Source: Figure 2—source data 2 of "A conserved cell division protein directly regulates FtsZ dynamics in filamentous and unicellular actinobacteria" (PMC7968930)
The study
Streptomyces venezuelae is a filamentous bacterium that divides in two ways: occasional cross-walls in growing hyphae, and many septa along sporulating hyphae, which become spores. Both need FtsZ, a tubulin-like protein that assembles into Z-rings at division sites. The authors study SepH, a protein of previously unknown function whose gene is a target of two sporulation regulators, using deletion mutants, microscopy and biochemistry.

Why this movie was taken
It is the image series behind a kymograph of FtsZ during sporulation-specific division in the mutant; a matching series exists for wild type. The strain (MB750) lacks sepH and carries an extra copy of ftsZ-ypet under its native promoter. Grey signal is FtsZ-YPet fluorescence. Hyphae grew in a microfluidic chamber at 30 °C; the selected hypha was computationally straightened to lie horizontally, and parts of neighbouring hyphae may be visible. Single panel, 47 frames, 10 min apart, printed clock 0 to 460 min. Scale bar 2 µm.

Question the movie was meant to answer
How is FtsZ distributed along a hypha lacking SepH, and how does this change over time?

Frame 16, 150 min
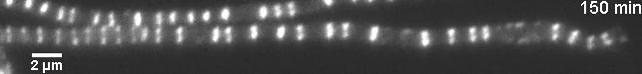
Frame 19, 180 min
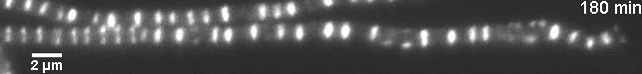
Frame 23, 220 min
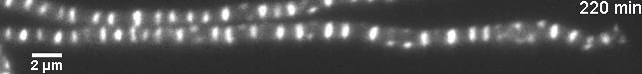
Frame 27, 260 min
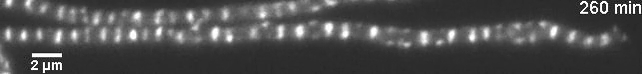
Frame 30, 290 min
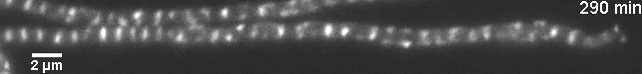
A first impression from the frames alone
FtsZ clusters in the gap sit where the missing rings should be. Seen: at 190-230 min two foci on one flank hold steady about 1.0-1.2 µm from each other and from the flanking rings, so they divide the gap into roughly spore-length intervals. By 260 min foci also occupy the opposite flank, still without a cross-band. Inference: axial positions may be specified in the gap without SepH, while circumferential closure fails. That separates 'where along the hypha' from 'can filaments close into a ring'. The notes report persistent foci but not their match to the expected spacing.

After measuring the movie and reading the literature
FtsZ patches persist where division rings are missing
In one Streptomyces hypha lacking SepH, both of the wide stretches without division rings held the division protein FtsZ in lasting small patches at the cell edge, and in one of those two gaps, but not the other, the patches lay where the missing rings would be expected.

First, the limits. The test that would settle the claim, many gaps with SsgB or SepF and DNA co-imaged, cannot be run here, and the spacing test succeeded in only one of two gaps.

Sporulating Streptomyces hyphae lay down a ladder of FtsZ rings. Without SepH some rungs are missing, and the source paper says no discrete FtsZ signal is visible there. The movie behind its Fig. 2D shows otherwise in both wide gaps of this hypha.

In the 3.4 µm gap, two lower-edge patches are detected in 10 of 10 frames from 180 to 270 min, dividing it into about 1.10, 1.20 and 1.07 µm. Edge profiles stay correlated over 80 min; after 320 min, in the same place, they do not. Five ordinary mutant intervals and 12 of 14 measurable wild-type intervals lack patches at that time. One wild-type exception aligns with a ring in a second hypha; the other is unexplained. Wild type has no gap this wide, so it cannot show that patches depend on losing SepH.

The first reader's description needs changes. Upper-edge patches are present by 180-190 min, not only by 260, and a faint pair appears at 130-150 min. The proximal site carried a ring-like band at 110 min that was gone by 120 min, as a neighbouring ring appeared. Missing cross-bands are clear at the distal patch (10 of 10 frames below the range of young rings) but not constant at the proximal one (7 of 10; ratios).

The paper's kymographs follow the hyphal centre. Plotted separately, the centre of this gap is nearly blank while its edges show the patches, a likely reason they went unreported.

Are the patches where rings should be? In this gap the flank means lie close to thirds (p about 0.01, post hoc), though the upper edge alone is borderline (0.03-0.08). In the 4.5 µm gap the patches are staggered between edges and fit no better than chance. Exclusion around existing rings would also place two patches near thirds.

In Video 2, by eye, edge patches lie in at least two gaps of one hypha, often staggered, and one patchy site becomes a ring.

The likeliest reading, inferred, is stalled pre-rings. Staggering and the lost band speak against a simple version of it, and arc length and cause are untested. Wild-type S. coelicolor passes through a multi-focus stage before rings complete, so this is a new case of a known kind; what is new is their persistence in sepH gaps.

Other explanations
1. Exclusion only: patches form beyond about 1 µm of existing rings, and two patches then fall near thirds. For: shorter intervals are empty, the larger gap is irregular. Against: gap 1 beats simple exclusion nulls (flank means p 0.007-0.014 with 9-12 px exclusion), post hoc; upper flank alone does not at 12 px (p 0.08). About 45% for the spacing, compatible with stalled pre-rings.
2. Remnants of rings made then lost or moved: band at 391 at 110 min. About 25% for the proximal site; the distal site only ever showed a faint pair.
3. Ordinary FtsZ clusters as in WT after ring disassembly from about 250-290 min. For: similar look, and WT late foci persist partly (correlation 0.62-0.70 at lag 1 and 0.2-0.5 at lag 8). Against: here they appear while rings are bright and are steadier. About 25%.
4. Faint complete rings or short helical segments seen in widefield. For: proximal midline ratios, staggered foci. Against: distal ratio 0.05-0.34. About 20%.
5. Imaging artefact (overlap, drift, compression): under 5%; rings stay fixed and no other hypha overlaps this gap on the lower side.
The rivals overlap, so these do not sum to 100%.

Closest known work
Nearest, opened: PMC2625393. In wild-type S. coelicolor, regularly spaced FtsZ foci, then multiple foci per septal plane, precede complete Z-rings. Same: foci as a pre-ring stage. New here: foci lasting over 90 min in ringless gaps of a sepH mutant, against the source paper's statement of no discrete signal. Also opened: PMC8748795 SepX (unstable rings, and migrating rings in a sepX dynB mutant, same midline kymograph; gap foci not described in the passages read); PMC11481543 CglA (failed, irregular FtsZ-YPet rings in swollen hyphae); PMC9823044 (FtsZ accumulations that do not cross vegetative hyphae). Search openings only, not opened: PMC8061694, PMC4852450, PMC5943314 (SsgB recruits FtsZ). The ΔdynAB study was seen only as cited in the source.

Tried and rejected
Opposite flank filling only by 260 min: rejected. Lattice in the larger gap with 2, 3 and 4 sites: not supported; a single p of 0.026 (lone lower focus, 2 sites) among many tests is not counted. Persistence in an ordinary interval (345-373) as negative control: correlations as high as 0.55-0.88 up to lag 5 because ring tails dominate, so uninformative, and the gap correlation may also contain some ring-edge signal. Persistence in gap 2 is lower on the lower flank (0.73 falling to 0.42). Video 2 straightened kymograph: discarded as misregistered; replaced by direct viewing. Upper neighbouring hypha: not measured, cut by the frame edge.

